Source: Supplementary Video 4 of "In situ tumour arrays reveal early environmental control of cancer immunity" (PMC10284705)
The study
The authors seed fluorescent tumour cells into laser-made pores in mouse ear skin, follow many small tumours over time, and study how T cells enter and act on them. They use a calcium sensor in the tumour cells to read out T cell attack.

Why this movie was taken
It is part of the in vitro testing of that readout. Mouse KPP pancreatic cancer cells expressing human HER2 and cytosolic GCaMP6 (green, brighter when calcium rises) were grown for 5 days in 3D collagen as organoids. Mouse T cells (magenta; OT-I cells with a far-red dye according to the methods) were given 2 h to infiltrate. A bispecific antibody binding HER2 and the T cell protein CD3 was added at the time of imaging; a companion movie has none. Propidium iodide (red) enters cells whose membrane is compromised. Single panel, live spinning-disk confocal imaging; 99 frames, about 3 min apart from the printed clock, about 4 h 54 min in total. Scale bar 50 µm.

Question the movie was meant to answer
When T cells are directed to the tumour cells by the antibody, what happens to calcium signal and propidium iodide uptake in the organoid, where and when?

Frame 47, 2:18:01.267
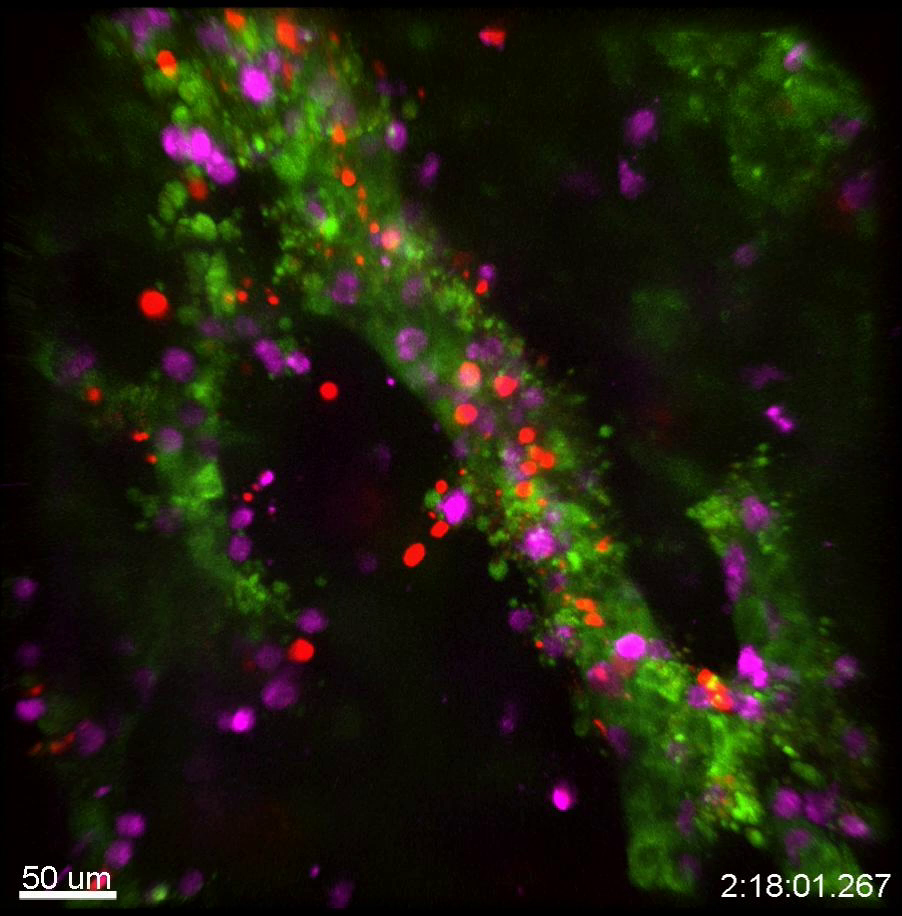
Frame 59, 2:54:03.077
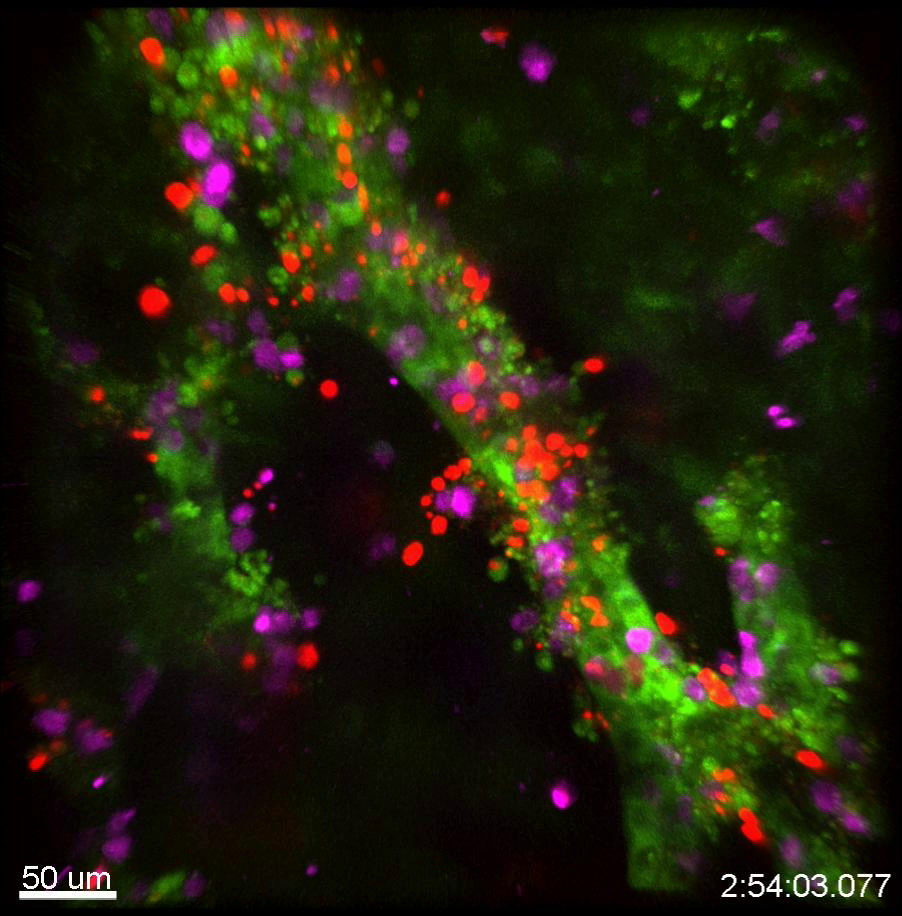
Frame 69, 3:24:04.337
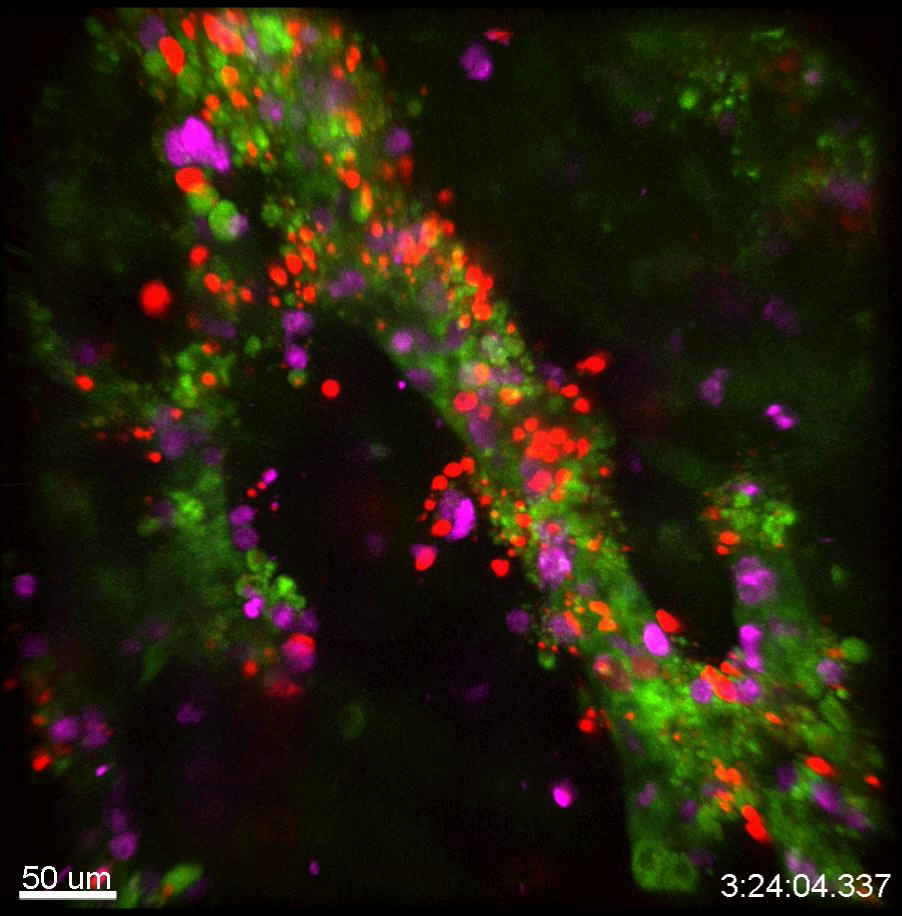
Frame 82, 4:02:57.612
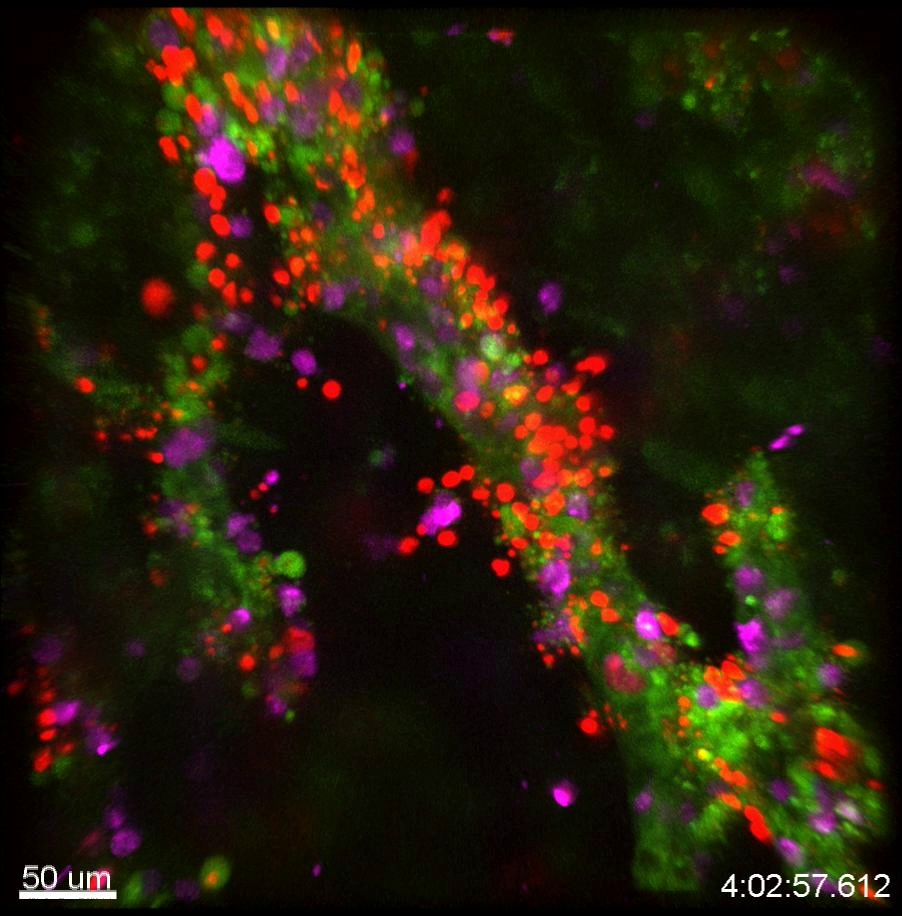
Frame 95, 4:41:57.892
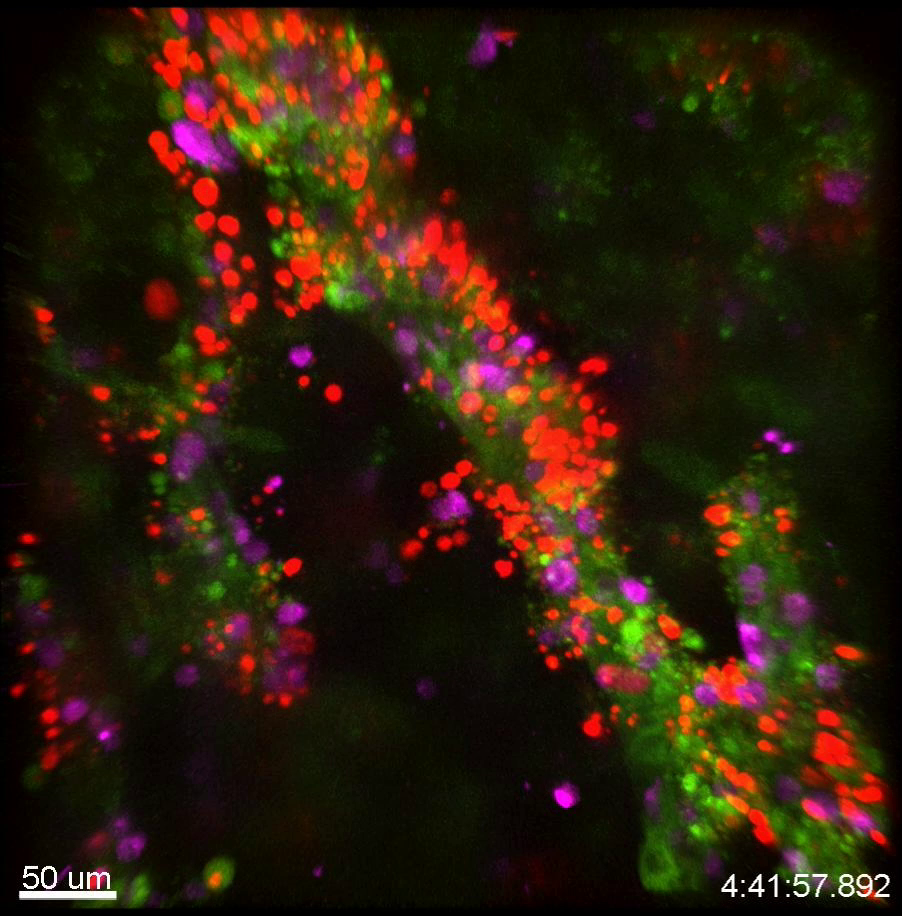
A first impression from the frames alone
One side of the same cord is destroyed while its smooth concave edge stays intact and dye-free. Seen: from about 2:06 the outer edge becomes ragged with GCaMP-filled blebs and then lined with propidium iodide bodies (dense by 3:24). The concave inner edge, within the same cord width, keeps a smooth contour and largely excludes dye to 4:54. T cells lie within or next to that spared strip too. Inference: protection may come from edge geometry or tension (for example an actin cable along a concave border), from a thicker matrix interface, from fewer effective T cell contacts, or from antibody or T cells arriving mainly from the other side. Epithelial curvature as a modifier of T cell killing would be worth testing.

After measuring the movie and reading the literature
Concave tumour edges were not generally spared
In one tumour cord under T cell attack, one flank died while a short, gently inward-curving stretch opposite it survived, but inward-curving edges elsewhere in the same movie were not spared, so curvature is not a supported reason; fewer T cells there at the start is a partial and untested explanation.

Not testable here: T cell contact in depth, HER2, antibody spread, actin and matrix were not imaged, and there is only one in vitro antibody movie. What follows describes one stretch of one cord.

The picture the first reader described is there. Along about 70 µm of the main tumour cord, the outer flank blebs and fills with propidium iodide bodies while the opposite border keeps a smooth line. Over frames 70-99 dye covers 1.6% of the inner 20 µm and 43% of the outer 20 µm. Outer blebbing starts by frames 20-36, earlier than stated, and the inner border begins to take up dye at the end (6% at frame 99). Part of the outer rim lies beyond the original outline, so bulging or shed dead bodies exaggerate the contrast.

Protection by a concave edge is not supported within the movie. The stretch is barely concave, radius about 175 µm. Of 16 distinctly concave segments elsewhere on the outline, 2 stayed dye-free (1 with other strip depths), against 30 of 87 segments overall (24 and 25 with the others). The notch between the two cords has dye-filled bodies by frame 43.

The side that died had more T cells early: 35% against 9% cover in the first hour. Over the whole outline, early T cells at the border and just outside it go with later dye (rho 0.44; still 0.35 without this stretch and its opposite flank), and 1 of 27 high-cover segments stayed dye-free against 16 of 32 low-cover ones. But this weakens as the strip moves inward (rho 0.19, p 0.17), is not graded, and in inner-outer pairs holds at 9 of 13 positions, not significantly. T cells present later in the spared strip do little for 2.5 h. Early T cell position is therefore the leading explanation, at about 45%, not a demonstrated cause. Depth, antibody access, HER2 level or a property of that border other than curvature remain open.

The paper shows the asymmetry without comment in Extended Data Fig. 6b and plots only whole-organoid medians. That local T cell density and repeated hits govern death of solid tumour cells, with a lag of 1.8 ± 1.5 h, is published (PMC8410835; related, PMC9166723). The no-antibody movie has almost no death and cannot test the idea. What is left as new is a single unexplained spared border.

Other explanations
1. Concave geometry protects (about 5%). Against: only 2 of 16 clearly concave segments (>20 per mm) were spared, and 1 of 16 with two other strips, compared with 30, 24 and 25 of 87 overall. Curvature versus final PI rho 0.01-0.18, no p below 0.2 where tested. One broad setting gave rho 0.27, p 0.05 with PI at frame 69, in the opposite direction to protection. The fork notch has PI bodies by frame 43. For: the smooth contour persists in this one stretch.

2. A local property of this border that is not curvature: tension, matrix interface, cells harder to extrude (about 10%). For: late T cells lie in or over the strip with little dye. Nothing measured tests it.

3. Antibody or T cells arriving mainly from one side (about 12%). Against: the inner side just below is killed and T cells roam both sides. Antibody was not imaged.

4. Depth, or dead bodies bulging and collecting on the outer flank (about 15% as main cause, likely contributor). For: much PI lies outside the old outline. Against: the inner strip is itself intact.

5. Low HER2 or unresponsive cells (about 10%). Calcium transients occur in the strip, including frame 41, but do not prove a hit.

6. Segmentation, drift or display artefact (about 3%). Per-frame edge tracking and the published panel show the same pattern.

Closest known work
Nearest: PMC8410835 (opened at passages). OT-I killing of solid tumour cells with a GCaMP6s readout. Same: death depends on local T cell density and repeated hits; lag from T cell binding to target death 1.8 ± 1.5 h; regional killing in vivo. Differs: B16F10 and MEC-1 cells, no bispecific antibody, no comparison of two edges. Left as new: only the description of one cord with one spared border.

PMC9166723 (opened at passages): on B16 spheroids, first fragmentation occurs with a mean of 3.4 T cells within 30 µm, rarely one. Same: local clustering. Differs: round spheroids, no bispecific antibody in the passages read.

PMC8771540 (opened at passages): CEA bispecific antibodies on colon organoids by live confocal imaging; no edge or curvature analysis in the passages read.

PMC12527913 (abstract only): concave epithelial edges use purse strings; no T cells. PMC6162274 and PMC12137650 (abstracts only): adherent cells, and modelled cell migration, favour concave surfaces; no curvature-T cell link was found here (rho about 0 to 0.07).

Three searches found no paper linking tumour edge curvature to T cell killing.

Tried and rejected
Concavity as protection: rejected at several smoothing scales and strip depths. Curvature as a guide to T cell position: no link here or in the no-antibody movie. Absent calcium signalling in the spared strip: rejected, relative green fluctuation 0.36 inner vs 0.32 outer. Drift or repeated frames: rejected. My own first reading, that death broadly follows early T cells, was narrowed: it fails with an inward-only strip and in the paired test. A check was a failed script with no result.

